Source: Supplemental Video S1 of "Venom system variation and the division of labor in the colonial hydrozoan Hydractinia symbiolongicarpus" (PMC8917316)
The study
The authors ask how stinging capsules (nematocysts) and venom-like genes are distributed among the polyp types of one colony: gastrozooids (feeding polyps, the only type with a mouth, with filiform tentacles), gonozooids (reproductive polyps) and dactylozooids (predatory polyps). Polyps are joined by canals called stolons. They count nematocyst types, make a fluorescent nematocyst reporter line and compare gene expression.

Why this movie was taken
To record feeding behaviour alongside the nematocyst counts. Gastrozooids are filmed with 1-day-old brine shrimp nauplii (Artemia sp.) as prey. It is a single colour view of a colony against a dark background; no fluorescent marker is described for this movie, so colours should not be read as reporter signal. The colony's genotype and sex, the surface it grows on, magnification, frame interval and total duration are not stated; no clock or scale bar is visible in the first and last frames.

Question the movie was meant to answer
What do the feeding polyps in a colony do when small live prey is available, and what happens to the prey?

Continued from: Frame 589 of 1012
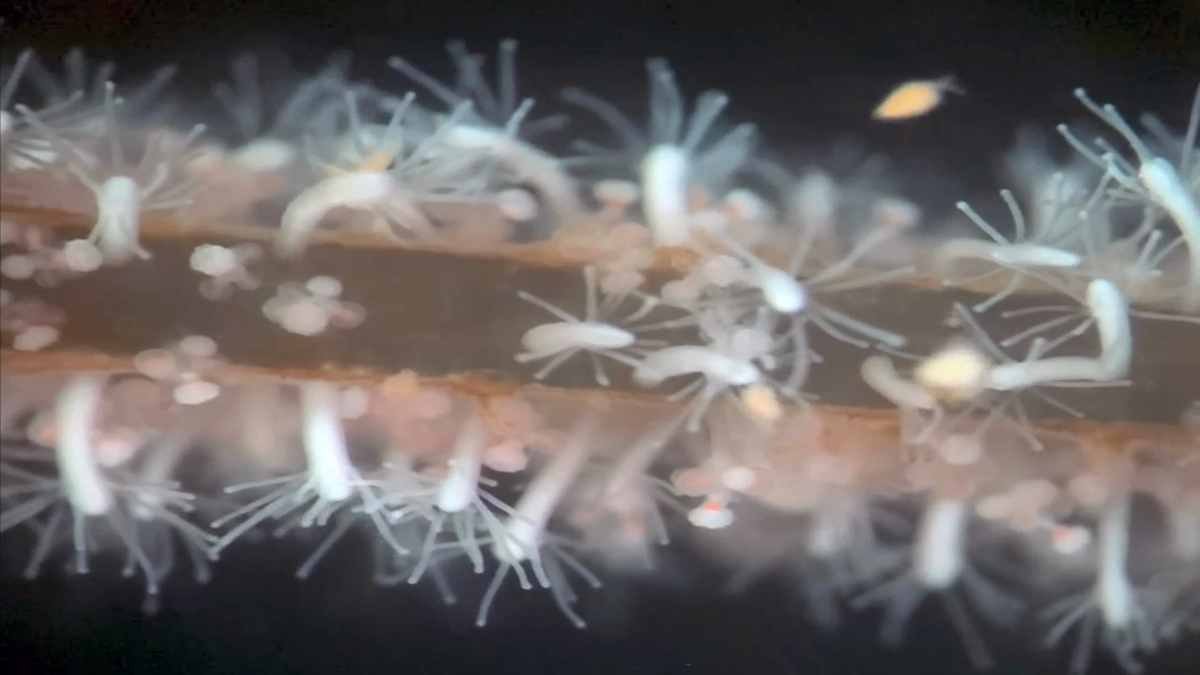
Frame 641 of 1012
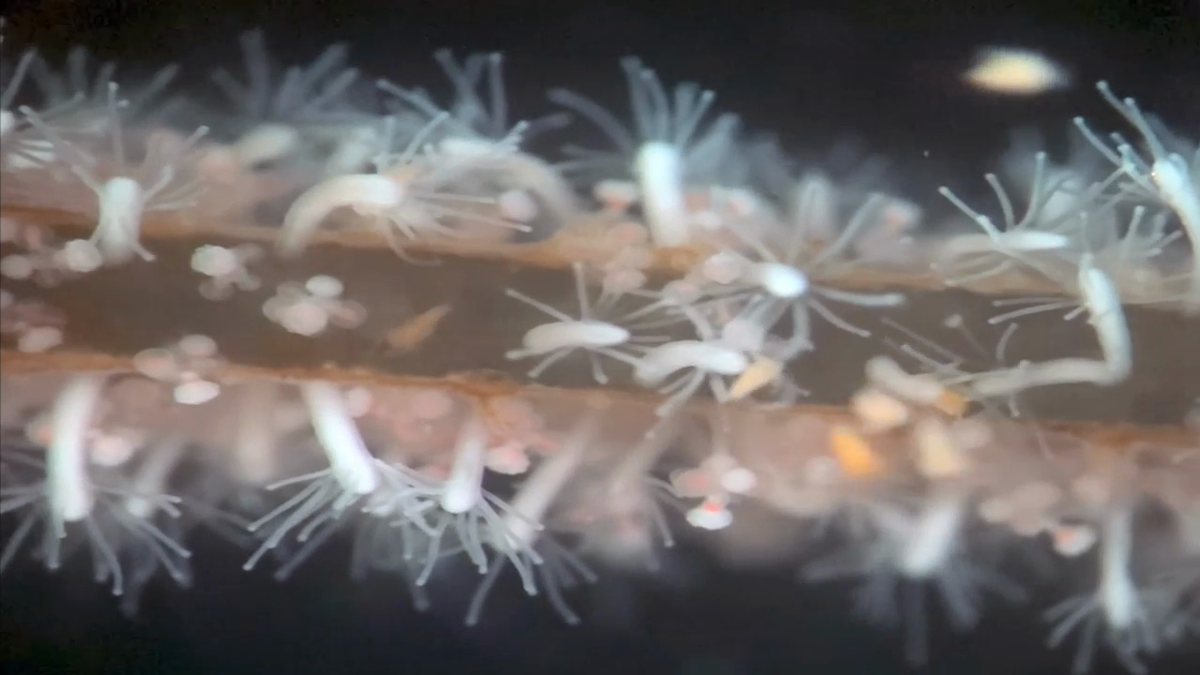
The small captor presses its mouth end to its nauplius, and the prey goes quiet. Once the newcomer moves aside, the prey lies end-on against the polyp's mouth and its movement falls to about the level of the bare substrate. That fits the authors' account that a brief touch by the mouth appears to paralyse or kill the shrimp. The exposed part also shortens, but the captor's column and tentacles are arching over it, so cover explains this as well as swallowing does. The tip of the reaching neighbour also arrives beside this prey, so both polyps may be in contact with it, as the authors report for gastrozooids next to a captor.

The newcomer swims on into open water, confirming that it was passing above the crowns rather than held. The central gastrozooid keeps its nauplius, which swings through several orientations without leaving, strengthening the tethering reading; by the end the polyp's mouth end lies beside it. At the upper-edge captor, the crown turns and only a trace of prey remains visible, so hiding or ingestion are both possible.

A lower-edge gastrozooid without visible prey leans into its neighbour's tentacles. Three blurred nauplii arrive near the small captor only at the end, none visibly caught.

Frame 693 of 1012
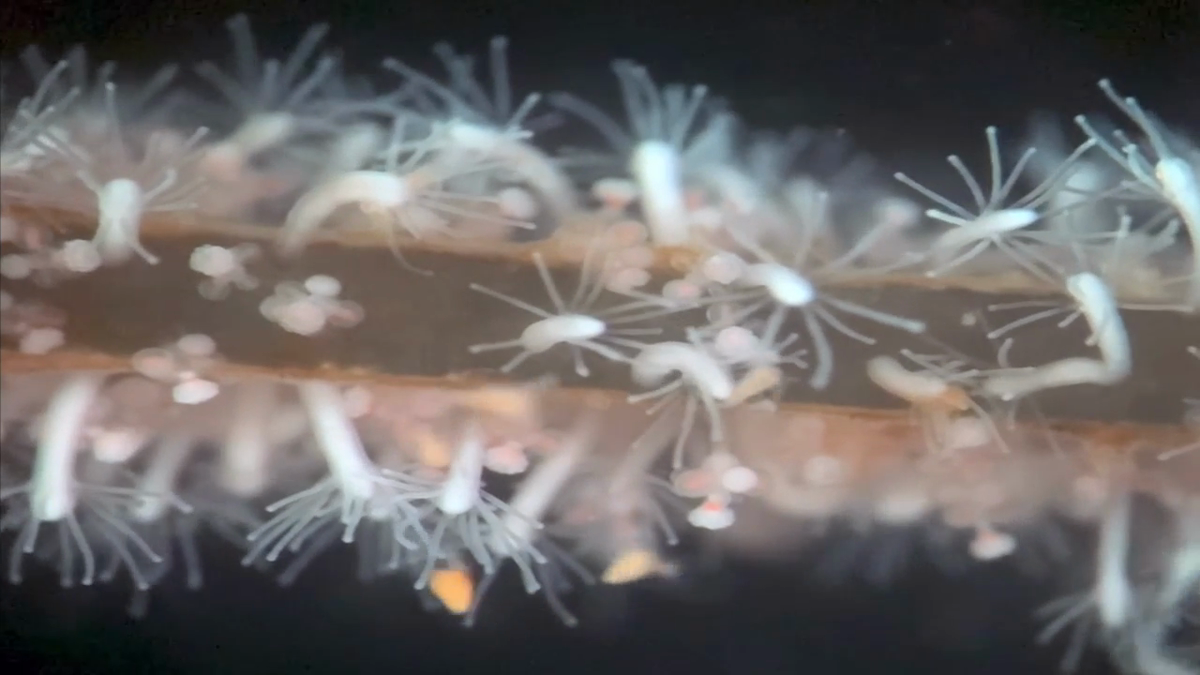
The central gastrozooid has moved from holding its nauplius to touching it with its mouth. Its oral end curves progressively down until the hypostome rests against the tapered end of the prey. The nauplius, which had been swinging, keeps one orientation throughout and looks paler. Ringed with small euryteles (PMC9959030), the mouth may be the place where venom is delivered, and the authors describe this touch as apparently paralysing or lethal. The quieting fits that, but I cannot see discharge, and no gape shows. One-sided ectodermal contraction probably drives the curve.

At the small captor, the still prey fades slightly under the polyp's column and tentacles; cover is enough to explain this.

Of the three newcomers, one sweeps past the central captor and its neighbour and leaves toward the lower-edge column bases. The other two dart outward, then slow near lower-edge tentacle tips. One lingers there, pivoting, and ends between the tips of clustered gastrozooids, so a first snag is possible but unproven.

A lower-edge gastrozooid farther along fades gradually from view after the nauplii leave, contracting or bending out of focus. A far-end upper-edge gastrozooid fans its tentacles without visible prey, so responses remain individual.

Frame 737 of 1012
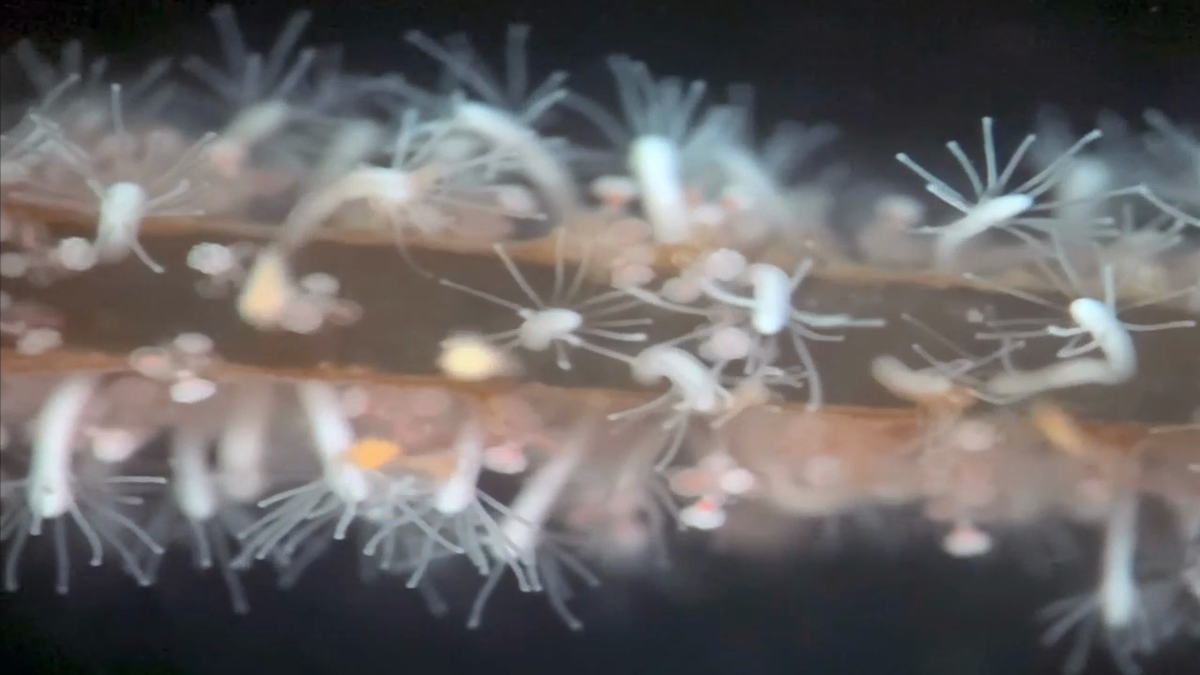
Several gastrozooids fail to secure prey that swims straight through their tentacles. The nauplius I thought might be snagged at the clustered lower-edge tips works inward, pauses near one mouth, then slips past a second crown to its column, so that possible snag was not a lasting hold. Capture probably needs enough nematocyst threads to anchor the prey, not just touch. A blurrier nauplius remains beside the first column, only pivoting, and may be held there.

Two others cross the substrate. One passes close to a gastrozooid's tentacles and carries on toward the gonophores; its blur leaves contact uncertain.

The central captor stays curved with its mouth against its motionless nauplius, which turns paler and is increasingly covered by tentacles; no swallowing is visible. Late on, a neighbouring substrate gastrozooid swings its column round so that its mouth points down toward this captor and prey. Such a turn toward a neighbour's catch is what the authors report, and cues from wounded prey could guide it.

At about the same time, the upright partner of the polyp reaching toward the small captor lowers its crown and fans its tentacles, and an upper-edge polyp withdraws from view. Such timing could reflect local signalling between polyps, known in hydroid colonies, shared prey cues or coincidence.

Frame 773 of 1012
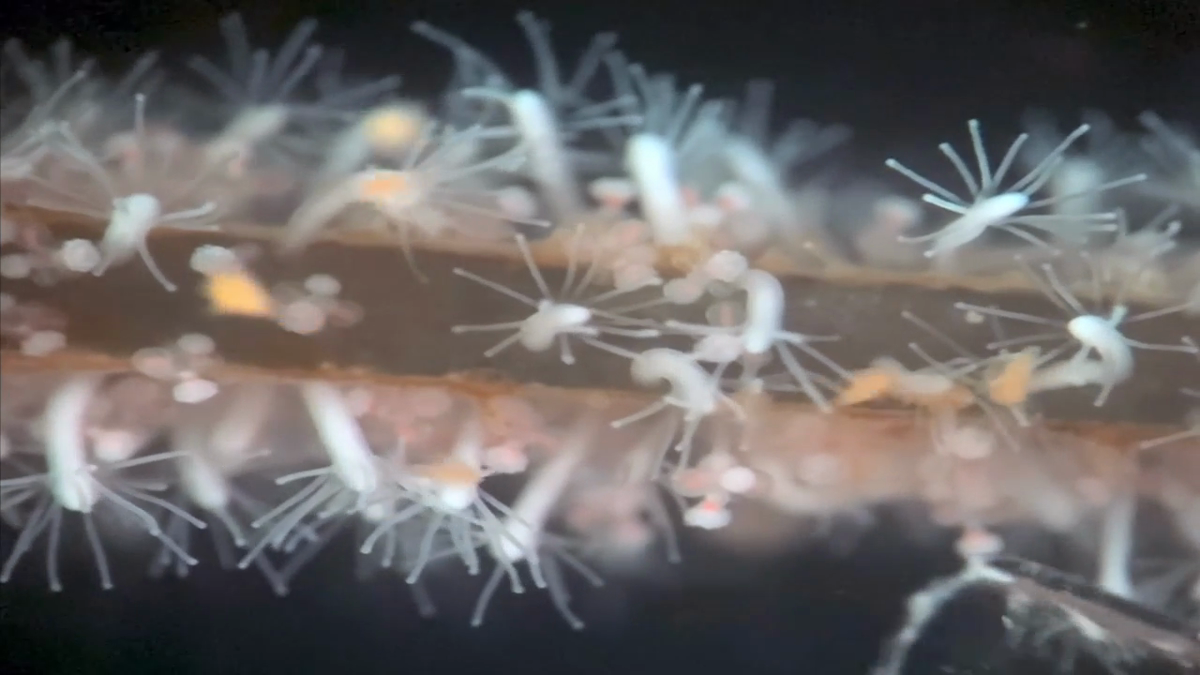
The upper-edge captor is meeting more prey than it visibly holds. One nauplius crosses from the gonophores to its crown and ends against the oral end, too recently to call caught; a blurrier one passes over the same crown and moves on, probably above it. The arched neighbour that had been leaning toward this captor gradually straightens and fans its tentacles, so that lean did not become shared feeding.

The sharp nauplius on the lower edge escapes past one column onto the substrate. The blurred one stays, but beside the adjoining crown, so I now assign that possible catch to the second polyp.

At the small captor, its still prey shows as a strip along the underside of the arched column, so it has been covered rather than swallowed. Two more nauplii arrive nearby. One loops through the gonophores to tentacles on the captor's other side; the second slows and pivots beside the crown of the far-end polyp that had reached across, while that polyp's upright partner curls more tightly. A first snag is possible.

An unidentified branching object meets gonophores late, without any visible spreading contraction.

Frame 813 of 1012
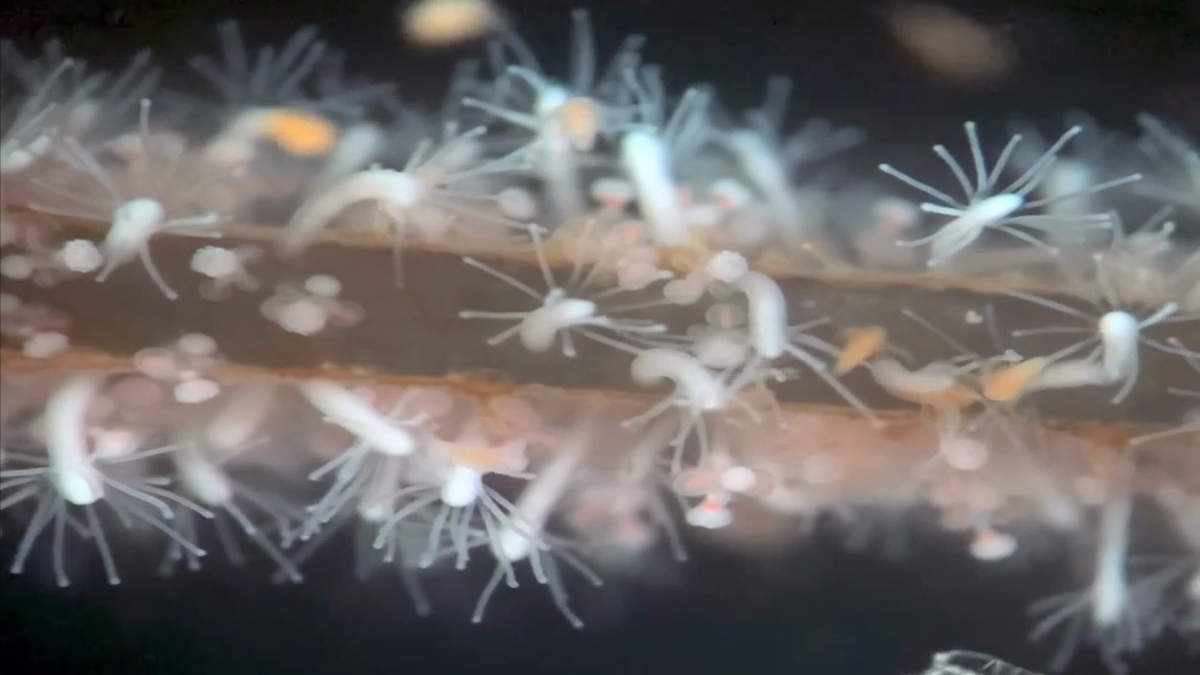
Touching a gastrozooid's mouth end does not guarantee capture. The nauplius last seen at the upper-edge captor's oral end slips behind its crown, passes under the column and reaches the next upper-edge crown, so the captor never secured it. The captor stays folded as before, neither straightening nor following; it may still be occupied with its own earlier prey. Another nauplius leaves the gonophores for a blurred upper-edge polyp, too recently to call held.

Near the small captor, both newcomers now only pivot in place, which favours snagging. The upright far-end polyp uncurls and lifts its crown, yet the nearer nauplius stays beside the tentacles of the low, reaching polyp, so this reaching polyp or the small captor may be holding it. Over the second nauplius, the gastrozooid that had turned toward the central catch keeps its mouth pointing downward.

On the lower edge, the possible captor's mouth turns outward with a prey patch still behind it, while an adjoining gastrozooid bends steadily toward it, perhaps following prey cues.

The stiff, transparent object withdraws and is probably a handling tool; the nearby gastrozooid remains extended, so the disturbance provoked no lasting contraction.

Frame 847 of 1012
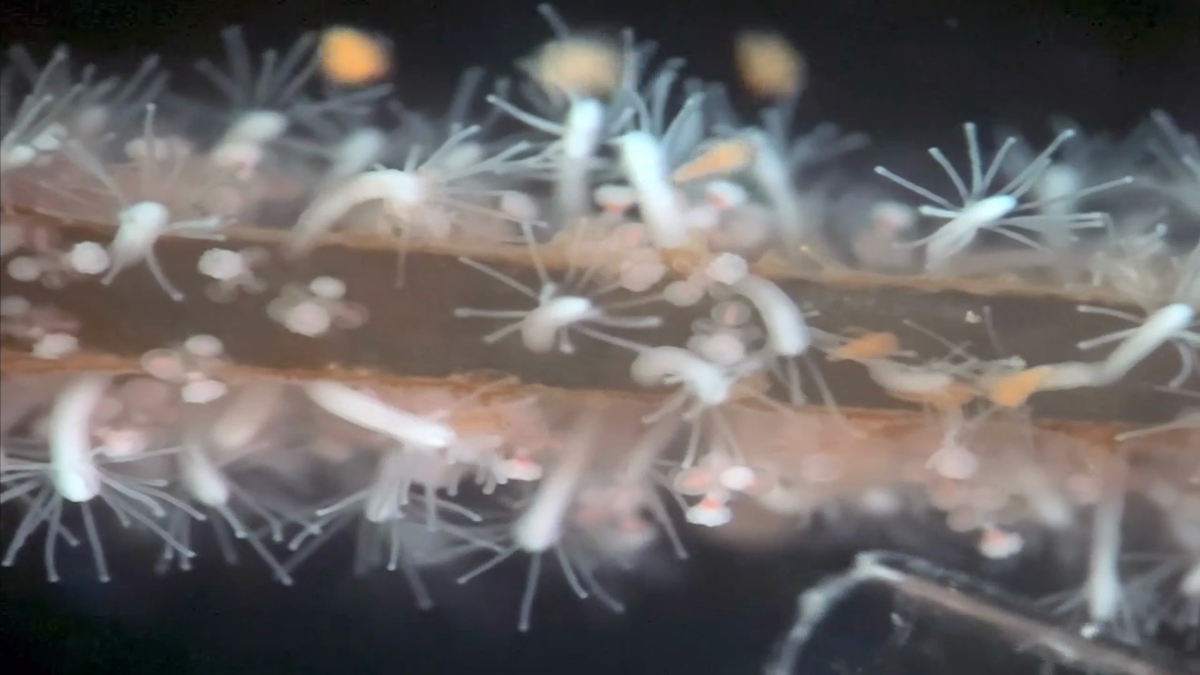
A lower-edge gastrozooid beside held prey contracts abruptly. Within about ten frames of the interval's start the possible captor jerks back toward the colony, its tentacles shortening markedly, and then sinks out of focus behind its prey patch. Shortening of column and tentacles together points to contraction all round rather than a one-sided bend. Its neighbours stay extended and the handling tool is far along the edge, so the trigger is local and unknown. The adjoining gastrozooid meanwhile stretches until its oral end lies beside the same patch. Cues from wounded prey probably guide it, though crowding alone could produce this overlap and no mouth opening shows.

Two upper-edge gastrozooids lose prey that was within reach. One nauplius slides down from a crown along the column, crosses the next column and ends between polyps; the other leaves the blurred polyp for open water. Lasting anchorage, not proximity, seems to decide capture.

Near the small captor, both nauplii still only pivot. The upright far-end polyp swings its crown away and the nearer nauplius does not follow, so that crown is not holding it. On the other side, a substrate gastrozooid bends steadily toward the second nauplius, perhaps to bring its mouth to snagged prey.

The tool returns and overlaps a far-end, lower-edge gastrozooid's tentacles without visible contraction.

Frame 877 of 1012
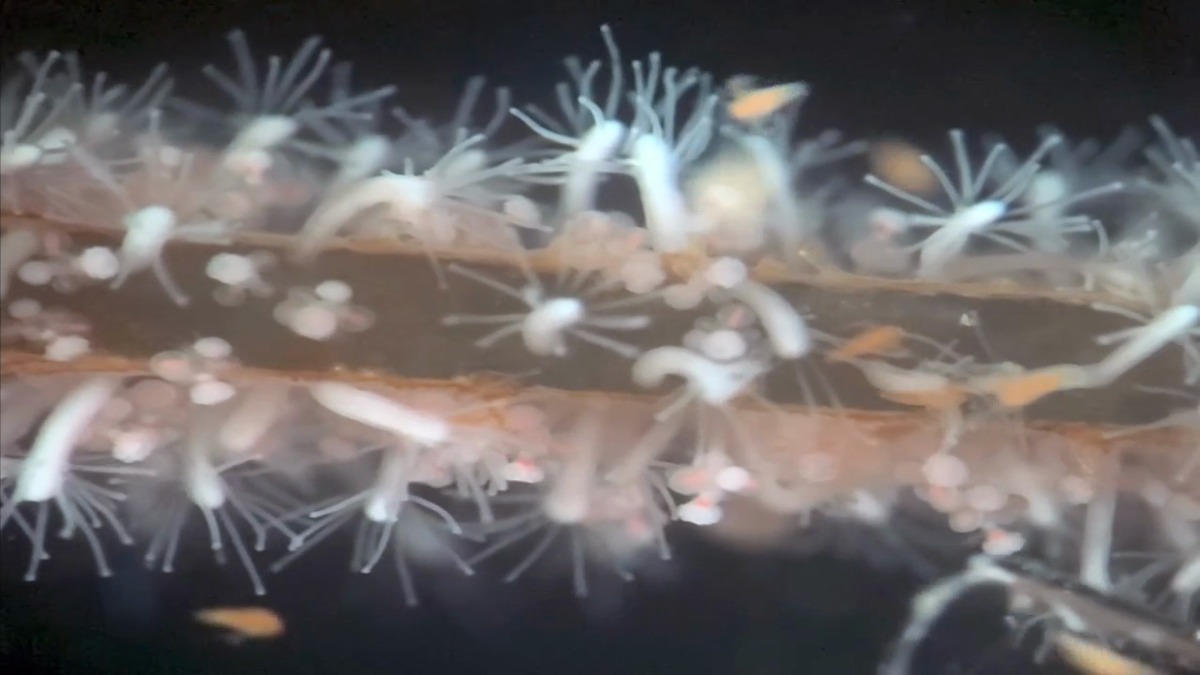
A nauplius turns back into the upper-edge crowns rather than being caught there. The one that slipped between two columns swims outward past the blurred gastrozooid's tentacles, pauses and turns, then heads back toward the upright neighbour's crown, so the pause was not a lasting hold. The next gastrozooid, whose crown it touched earlier, has meanwhile begun to fold over toward that upright neighbour with no prey at its mouth. Earlier contact, passing prey or spontaneous bending could explain this. Two defocused nauplii drift past nearby crowns, probably at another depth.

Near the small captor, both nauplii remain. The nearer one rotates to lie along the substrate edge while the upright far-end polyp's crown stays turned away, so sustained tethering by other tentacles still fits. The gastrozooid beside the other nauplius stops bending, and no engulfment shows.

On the lower edge, another nauplius runs outside the tentacle tips and slows in open water, uncaught. One gastrozooid's crown recedes from focus just after it passes, by contraction or bending; touch, water movement or spontaneous activity could explain this. Farther along, a column swings gradually outward, perhaps searching. Gonozooids show no comparable response.

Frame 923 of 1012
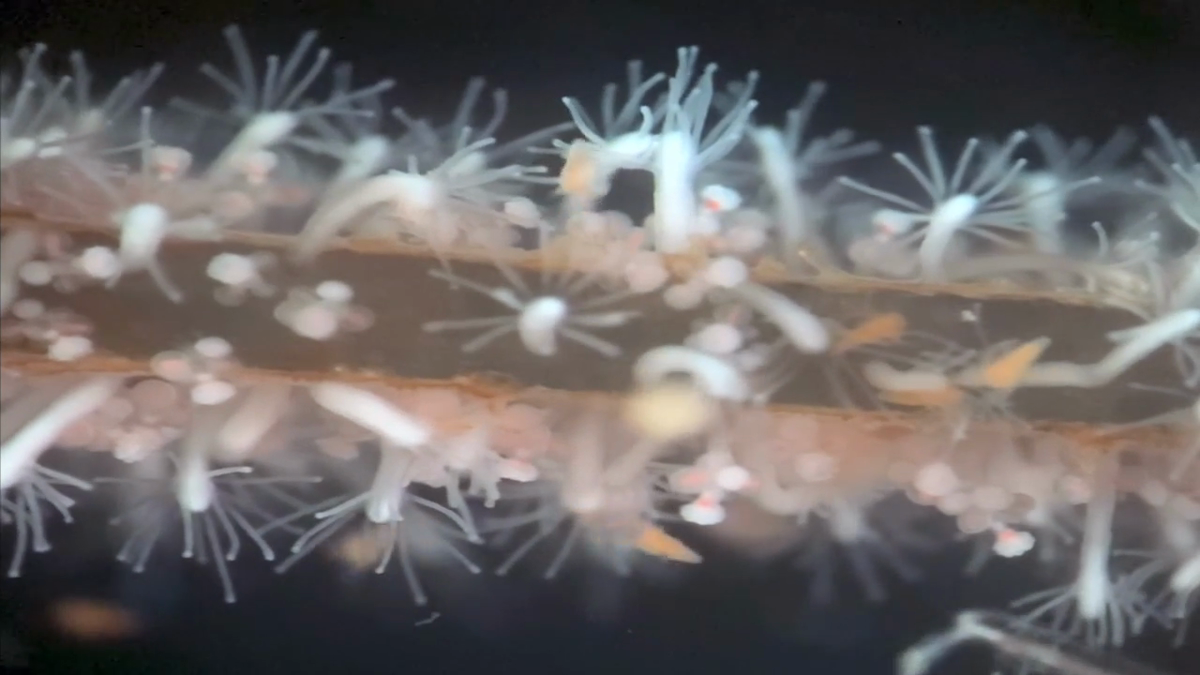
An upper-edge gastrozooid that was already folding receives prey. The nauplius crosses the upright neighbour's crown without being stopped, then reaches this polyp at about frame 890 and stays, swinging to several orientations beneath its tentacles. Most of the fold came before the nauplius arrived, so this contact cannot have started it; an earlier touch by the same nauplius or spontaneous bending may have. The polyp's mouth points away from the prey, toward the neighbour, while tentacles on its outer side lie over the nauplius. Adherent nematocysts on those tentacles probably hold it, with no mouth contact visible. The upright neighbour stays straight.

Two more nauplii run along the lower edge and enter tentacle crowns. One shifts and pivots within its crown for most of the interval; the other arrives later. Neither is proven held.

The nauplii near the small captor remain. One keeps swinging, so whatever holds it has not immobilised it, which is plausible for tentacles armed mainly with non-toxic adherent capsules (PMC9959030). The gastrozooid beside another stretches closer, until its mouth almost reaches the prey.

A strongly defocused body, probably a nauplius above the polyps, passes over the substrate uncaught. The lower-edge gastrozooid near the tool stays extended.

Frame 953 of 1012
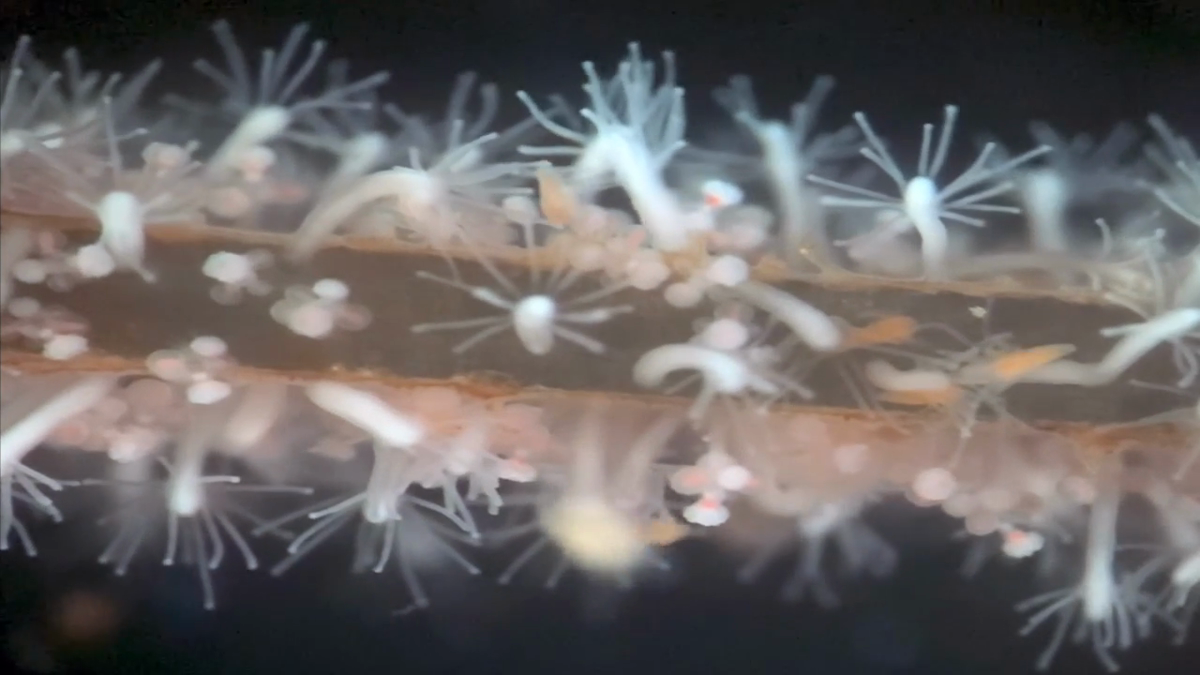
A second upper-edge gastrozooid bends toward prey that its neighbour is holding. The nauplius stays beneath the tentacles of the folded polyp, swinging and moving slightly down. The upright column beside it stays straight for some fifty frames after the prey arrived, then from about 943 tilts steadily toward it. The two crowns overlap and look like one arch, but they belong to separate polyps. One-sided ectodermal contraction probably drives the tilt. The authors report that gastrozooids near a captor may bend toward its prey, and this delayed, directed movement fits; cues from wounded prey or the neighbour's own movement could trigger it.

Near the small captor, a substrate gastrozooid completes a long stretch and from about 930 its mouth lies against one nauplius. That prey hardly turns afterwards, although it had already grown quiet before the touch. The nauplius nearest the far-end polyps still swings through 25–30°, with no mouth seen on it, and none visibly shrinks.

On the lower edge, one nauplius leaves its crown, passes the next gastrozooid's tentacles and disappears from view. The other keeps pivoting within one crown, so a snag there is now more likely. The strongly defocused body drifts outward over that crown, apparently above the tentacles.

